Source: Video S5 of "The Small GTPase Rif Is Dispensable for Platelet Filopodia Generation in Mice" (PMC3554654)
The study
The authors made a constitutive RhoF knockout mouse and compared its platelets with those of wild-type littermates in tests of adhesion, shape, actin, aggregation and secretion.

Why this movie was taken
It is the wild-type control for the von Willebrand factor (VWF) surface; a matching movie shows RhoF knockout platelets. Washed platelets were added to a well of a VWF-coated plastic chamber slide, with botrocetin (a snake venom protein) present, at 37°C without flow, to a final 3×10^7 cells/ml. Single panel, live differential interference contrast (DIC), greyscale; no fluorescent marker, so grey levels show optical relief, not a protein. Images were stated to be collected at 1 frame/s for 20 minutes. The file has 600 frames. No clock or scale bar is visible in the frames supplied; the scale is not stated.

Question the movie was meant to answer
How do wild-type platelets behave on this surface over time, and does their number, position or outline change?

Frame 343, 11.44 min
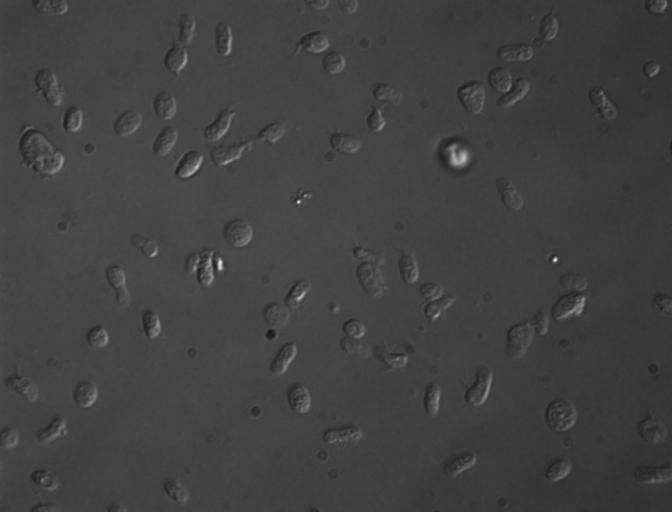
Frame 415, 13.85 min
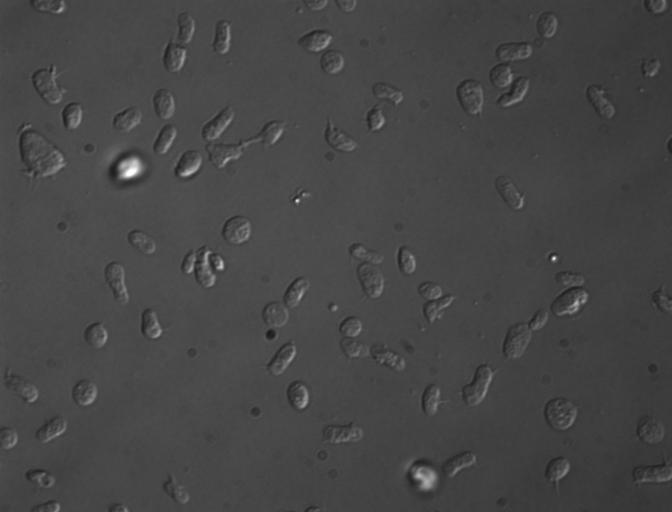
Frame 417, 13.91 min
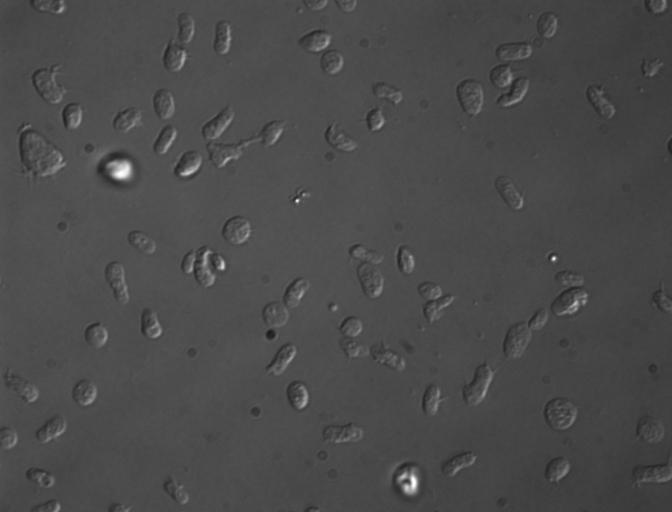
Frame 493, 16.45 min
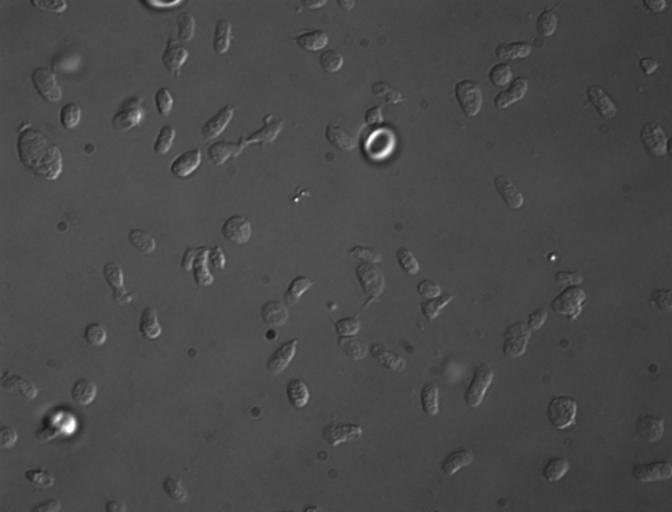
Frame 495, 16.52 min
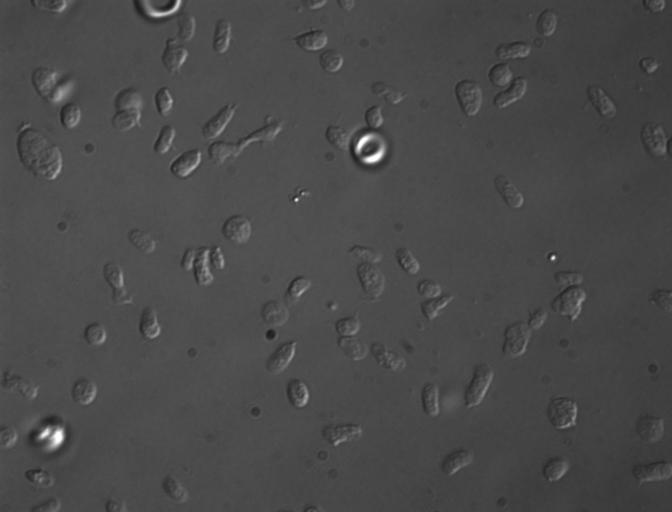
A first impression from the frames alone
Three neighbouring quiet platelets change shape one after another, late and within about two to three minutes. Seen: these ovals are bound by about 4.5 min and stay nearly smooth for about eight minutes while others remodel. The left one is irregular by 12.24-12.54 min, the lower one is narrow and waisted by 13.11 min, and the upper one shrinks to a narrow, angular form between 14.28 and 14.85 min. A probable red cell moves through the group over the same period, but the left platelet had changed before contact. Known: red cells and activated platelets can release ADP, and platelets also release thromboxane. Inference: the sequence could be a local paracrine wave, or a nearby red cell acting as an agonist source, rather than independent GPIb timers. Chance clustering of late responders is the main alternative.

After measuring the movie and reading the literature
Three neighbouring platelets change late, probably by chance
Three side-by-side resting platelets do change shape abruptly within about two and a half minutes, but across 40 scored platelets in this one film neighbours were not detectably closer in time than chance, so separate delays explain it best, although weak influence between neighbours cannot be ruled out.

The tests that would settle cause (inhibitors, calcium imaging, red-cell removal, blind scoring) cannot be run on this movie. What can be run is a timing test, and it is null with limited power.

Platelets landing on VWF with botrocetin can sit as smooth ovals for minutes and then change abruptly. The first reader noticed three adjacent ovals doing this late. All three do: left at about frame 360, lower at 384, upper at 436. One still they used, frame 429, is out of focus, but frames 433 and 437 show the upper cell's change.

If cells recruited neighbours, nearby platelets should switch at similar times. I scored first changes in 40 platelets by eye, guided by image-dissimilarity traces. In 38 they fall between frames 145 and 560; two never change. Nearest neighbours differed by a median 84.5 frames against 104.2 for shuffled cells (p = 0.18), and 26 near pairs by 123 against 134 (p = 0.32). Adding 13 early changers kept this null. Simulation shows that the pair test would catch recruitment of 75% of neighbours (power 0.96), but would usually miss 25% (power 0.26).

Some results lean the other way. Within 80 frames of a neighbour's switch the rate is 1.72 times the rest (12 of 37 events, p = 0.073), though this falls to 0.89 with early cells included, and a 30-frame window shows nothing. A compact late triple has p of about 0.02, but was chosen after seeing this one example.

The red cell cannot have started the sequence by contact. It was 105 px from the left cell shortly after that cell began. Pooled, 0 of 37 onsets followed a large mover within 40 px and 30 frames, with about five expected; hidden cells may explain part of that deficit. A delayed effect on the lower or upper cell is not excluded.

The knockout VWF movie shows eight clear abrupt changes, too few to test neighbours.

The paper gives end-point shapes, and no individual delays in the passages read. Platelet-to-platelet sensitivity differences and secretion-based recruitment are known in human platelets, and GPIb responses can need ADP and thromboxane.

Seen: the sequence, the wide spread of delays, no detected neighbour synchrony. Inferred: individual delays plus chance adjacency, at about 80%. Untested: what sets the delay. The claim covers these 40 cells in one field, scored once without blinding, on an uncertain clock.

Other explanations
1. Local paracrine recruitment. About 12%. For: 3 adjacent cells in 76 frames; the 80-frame hazard ratio 1.72, p = 0.073; PMC7272428 describes recruitment by secretion. Against: pair tests null, 30-frame hazard null, and early-changing neighbours c22 (33 px from lower) and c17 (54 px from left) did not bring a change for over 200 frames. Inference: diffusion of a small molecule over a few micrometres takes far less than a second, so it would not alone set 48 and 104 s gaps; a slow threshold response could. Indomethacin and apyrase were used in preparation and rest; the amount left in the imaging well is not stated.

2. Red cell as agonist source. About 4%. Against: no large mover detected near the trio at 355-360; 105 px from the left cell at 366, after its onset; about 80 px from the lower cell at 384; receded to about 130 px from the upper cell at 436. Within 40 px in the previous 30 frames: 0 of 37 onsets, 4.9 expected, p = 0.007; within 60 px, 4 of 37, 6.9 expected; within 80 px, 9 of 37, rate 0.56 vs 0.62 per 100 frames. The 40-px deficit may partly reflect hidden cells. 1 of 1 quiet cell followed after a clear overrun (c50, frames 467-495) stayed smooth. Counter-evidence: the lower and upper cells do fall in the 80-px exposed set and the upper cell in the 60-px set, so a delayed effect on these two is not excluded; the left cell is.

3. Focus, tilt or drift. About 2%. Knobs and spikes appear in focused frames and neighbours do not change; tilt may add to the narrow look.

4. Shared surface patch. About 2%; cannot be tested here.

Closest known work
Nearest: PMC7272428 (opened, passages). Single human platelets in droplets show a broad sensitivity continuum, and hypersensitive ones recruit others by secretion. Same: cell-to-cell variability and the paracrine idea. Differs: human, suspended, convulxin/TRAP/ADP; no surface or neighbour timing. What is left as new: only a per-cell list of switching times on static VWF plus botrocetin, with a null neighbour test of limited power.

PMC3976279 (opened, passages): GPIb-specific beads need secreted ADP and TxA2 for aggregation; cites the same need for mouse platelets with botrocetin/VWF in suspension. Stirred, no single cells. This speaks for a secretion role in this pathway.

PMC7281675 (opened, passages): per-cell stage times on fibrinogen and collagen IV; earliest spreaders chosen to minimise neighbour effects. No neighbour test.

PMC3138762 (opened, passages): Cdc42-null platelets; mentions filopodia on VWF.

No paper on neighbour timing of shape change on VWF was found in the title and abstract searches.

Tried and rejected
- Automatic first-onset rule: often near hand scores but up to hundreds of frames off, and confused by movers. Its late-triplet p = 0.011 and any-triplet p = 0.014 go against my reading; set aside because its onsets were unreliable. Its pair tests were null (p = 0.25, 0.33).
- Minimum local-triplet span p = 0.037 (0.046 without trio): cells around frames 251-259, one of six statistics, uncorrected.
- 80-frame hazard p = 0.073: one of three windows tried, not significant, vanishes with early cells.
- Fully automatic detection at stride 3: missed all three target cells; discarded. A check returned nothing.
- S6: 53 automatic events, only 8 clear by eye; neighbour p = 0.45, distance p = 0.59. One pair 40 px and 24 frames apart exists.
- Hand scores by one reader, not blind.

